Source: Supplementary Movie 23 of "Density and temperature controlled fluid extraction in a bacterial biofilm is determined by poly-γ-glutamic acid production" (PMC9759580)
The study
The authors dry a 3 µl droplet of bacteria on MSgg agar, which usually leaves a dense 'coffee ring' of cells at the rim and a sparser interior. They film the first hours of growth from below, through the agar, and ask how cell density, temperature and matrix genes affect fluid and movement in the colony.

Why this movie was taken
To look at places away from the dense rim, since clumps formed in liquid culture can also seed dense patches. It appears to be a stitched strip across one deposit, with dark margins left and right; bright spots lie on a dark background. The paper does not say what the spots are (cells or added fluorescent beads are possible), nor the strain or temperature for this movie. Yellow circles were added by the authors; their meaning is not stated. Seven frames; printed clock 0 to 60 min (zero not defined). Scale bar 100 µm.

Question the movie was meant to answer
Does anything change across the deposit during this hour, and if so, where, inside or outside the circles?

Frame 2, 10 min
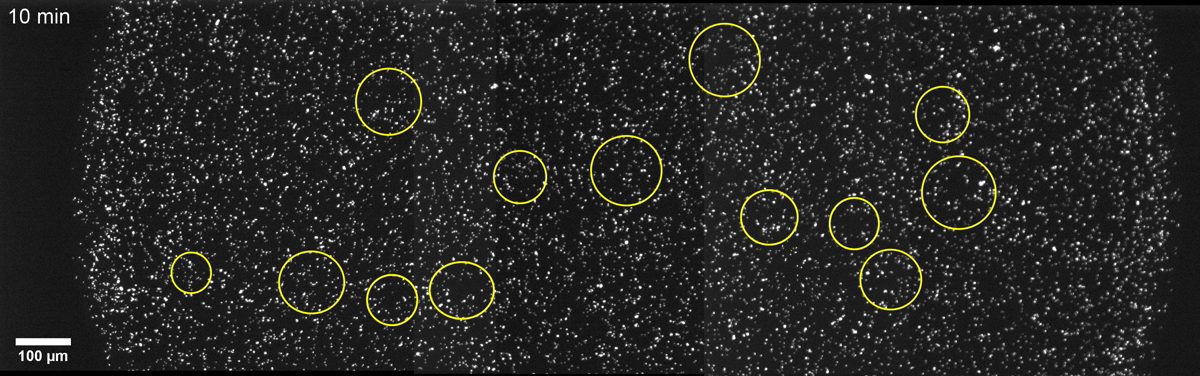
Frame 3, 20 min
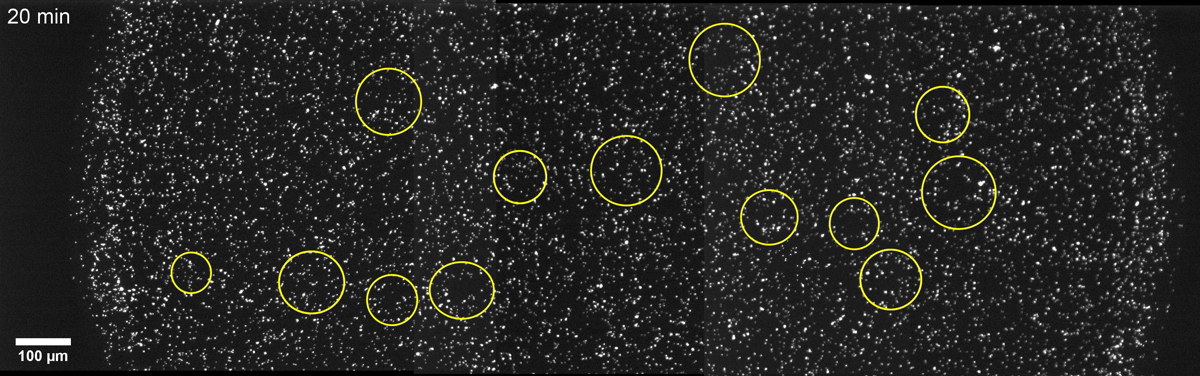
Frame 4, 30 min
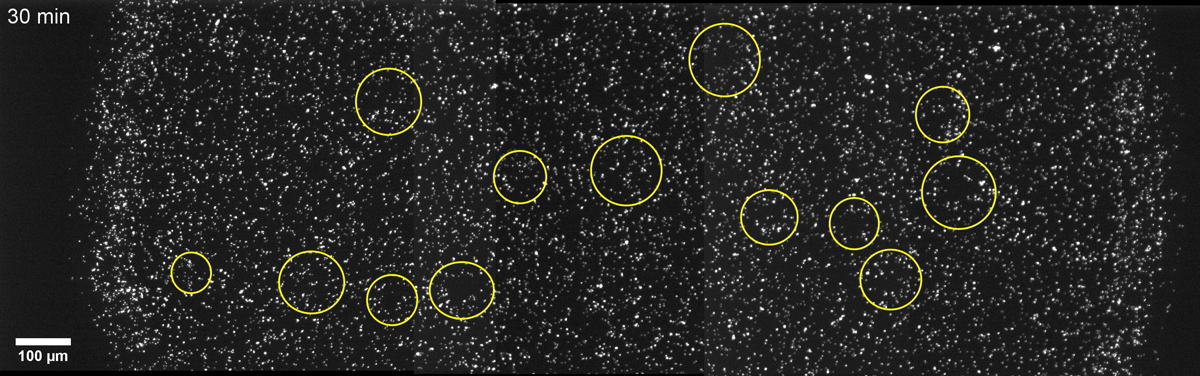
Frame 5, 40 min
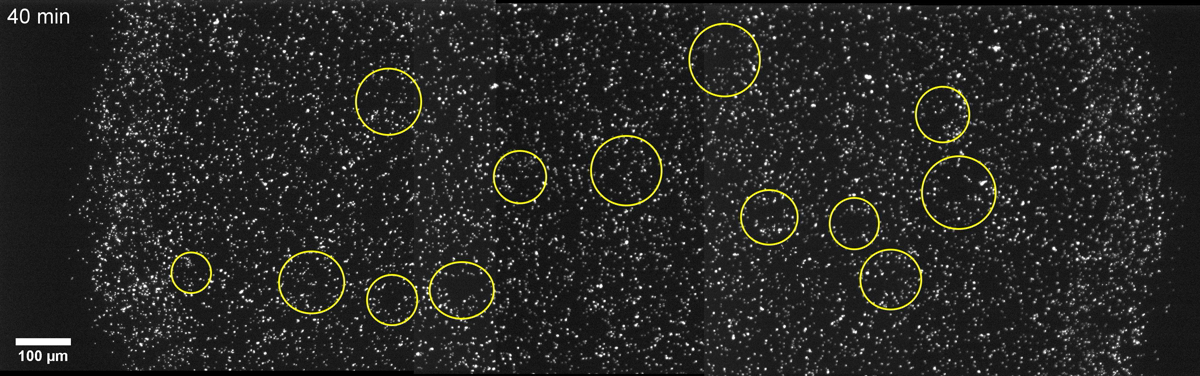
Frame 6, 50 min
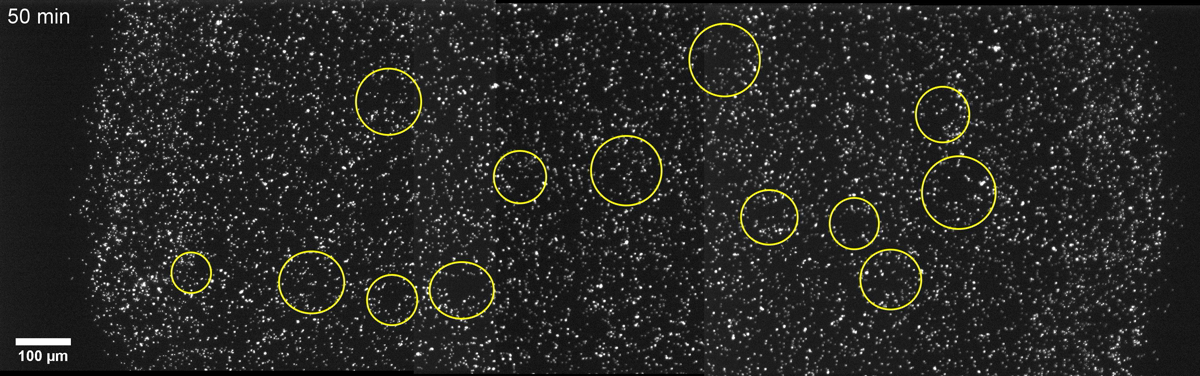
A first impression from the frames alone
Interior patches mobilise on their own, ahead of the rim and separate from it. Seen (from the frame-by-frame notes): spots in one circle shift by 10 min, in about five by 20 min, and in all by 40 min, while uncircled interior between them stays pinned. The small circle nearest one margin loosens at its core with unmoved spots still between it and the rim band. Inference: fluid or activity starts at many local sources, probably unseen clumps of cells, so the dense coffee ring is not required. This bears directly on whether liquid-culture clumps can replace the rim. Caution: the displacements are only about 2 µm, and the circles were drawn by the authors, possibly after seeing the outcome.

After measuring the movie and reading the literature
Interior patches loosen separately from the rim
In one young bacterial colony, small interior spots push tracer particles slightly outward, and 12 of 13 marked spots do so while unmoved ground still separates them from the advancing rim; the authors already report such local spots.

What could not be tested comes first. No cell image, mutant, killed-clump control or second deposit is available for this movie, so the cause of the movement is untested. The claims below cover 13 circles in one deposit.

When a droplet of Bacillus subtilis dries, most cells gather at the rim. The paper's main story is that fluid drawn from the agar starts there and moves inward. The first reader saw circled interior patches move before the rim front reached them.

The observation holds for 12 of 13 circles. Against 1,500 matched random discs, 3 circles have changed unusually by 10 minutes, 4 by 20, 12 by 30 and all 13 by 40. A search that ignored the circles found twelve patches at 40 minutes, eleven of them inside circles; the twelfth was an uncircled early patch cut by the top edge. Drift is small and smooth. Unmoved ground separates 12 circles from the rim on every path. The thirteenth, nearest the left margin, is joined to the rim front in the first frame where it clearly moves, so the reader's claim about it fails.

The motion is outward from the patch centres, 0.6 to 1.5 µm on average, in 10 to 12 of 13 circles depending on time. The outward steps are largest from 20 to 40 minutes. Start time shows no relation to distance from the rim, though 12 patches give little power.

Local starting points are therefore seen; fluid, poly-glutamate and clumps are inferred. Two results count against strong claims. The circles show no group excess of haze or bead density at time zero, although bead images are a weak test for cells. And the later slowing is no sign of a special arrest: every circle still changes more than background at the end, and ground behind the rim front slows in the same way. A small local colony growing and pushing beads aside remains a live rival.

The paper already says this. Its Discussion cites this movie for fluid invasion in small regions far from the coffee ring, possibly seeded by aggregates. All six figures were opened and none plots it; the supplement text and two viewed pages do not either. The closest other work I opened shows poly-glutamate gel ejecting cells locally from biofilms. What remains is modest: counts, near-common timing and outward direction. Beads plus cell images in wild type and a pgsB mutant would separate fluid from growth.

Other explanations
1. A local microcolony growing or thickening pushes beads outward, no fluid needed. About 30%. For: slow, radial, 1-3 µm. Against: the outward step falls after 40 min; but growth into a second layer could be brief, so it is not excluded.
2. Swimming cells in wet pockets as sole cause. About 5%. Against: motion is outward.
3. Fluid from the rim by narrow or hidden routes. About 4%. Against: no connected route for 12 of 13, no distance trend in 12, and the three earliest circles lie 384, 734 and 817 µm from the nearer edge. A film that leaves beads still would be missed.
4. Drift, seams, focus. About 1%. Against: random discs and blind search.
Circle choice after the outcome is probable but does not create the effect, since blind search recovers 11 of 13 at 40 min.

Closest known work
Nearest: PMC9759580 (opened), same movie and same claim. Left over: counts, timing and outward direction, in one deposit.
PMC13524836 (opened, passages): poly-glutamate gel swelling ejects motile B. subtilis cells locally from the biofilm interior outward; needs capBCAE, blocked by sorbitol. Same species, local and outward; differs in being cell dispersal from a biofilm in medium, not bead motion in a sparse early deposit on agar.
PMC9486643 (opened, passages): early NCIB 3610 colony in a coffee ring; expansion put down to division at the periphery; no independent early patches in the passages read.
PMC4613199 (opened, passages): beads track µm per second flow on swarms; different state.
PMC9122948 (search abstract only): founder density and location shape competition; not fluid.

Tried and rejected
Rejected by test: equal motion in random discs, a rim link for 12 of 13, drift or seams.
Went against my own earlier wording: slowing is not special to patches, since fixed rim windows also recover (for example 0.45 to 0.90 at x = 90-120), and the patches do not stop. By NCC the excess change in the last two steps is still 0.29-0.96 of its peak. By radial motion only 7 of 13 circles peak in the 30-40 min step, against 11 of 13 by NCC.
Null without a positive control: haze and bead density at time 0. Weak measures not relied on: median displacement (background 0.73 px by 60 min; 16% of background tracks lost, 18-58% in circles); column-mean right front at 50-60 min, biased by patches; Movie 7 NCC, noisy from overlays (interior 0.63 then 0.48, rim zone 0.38 then 0.34).

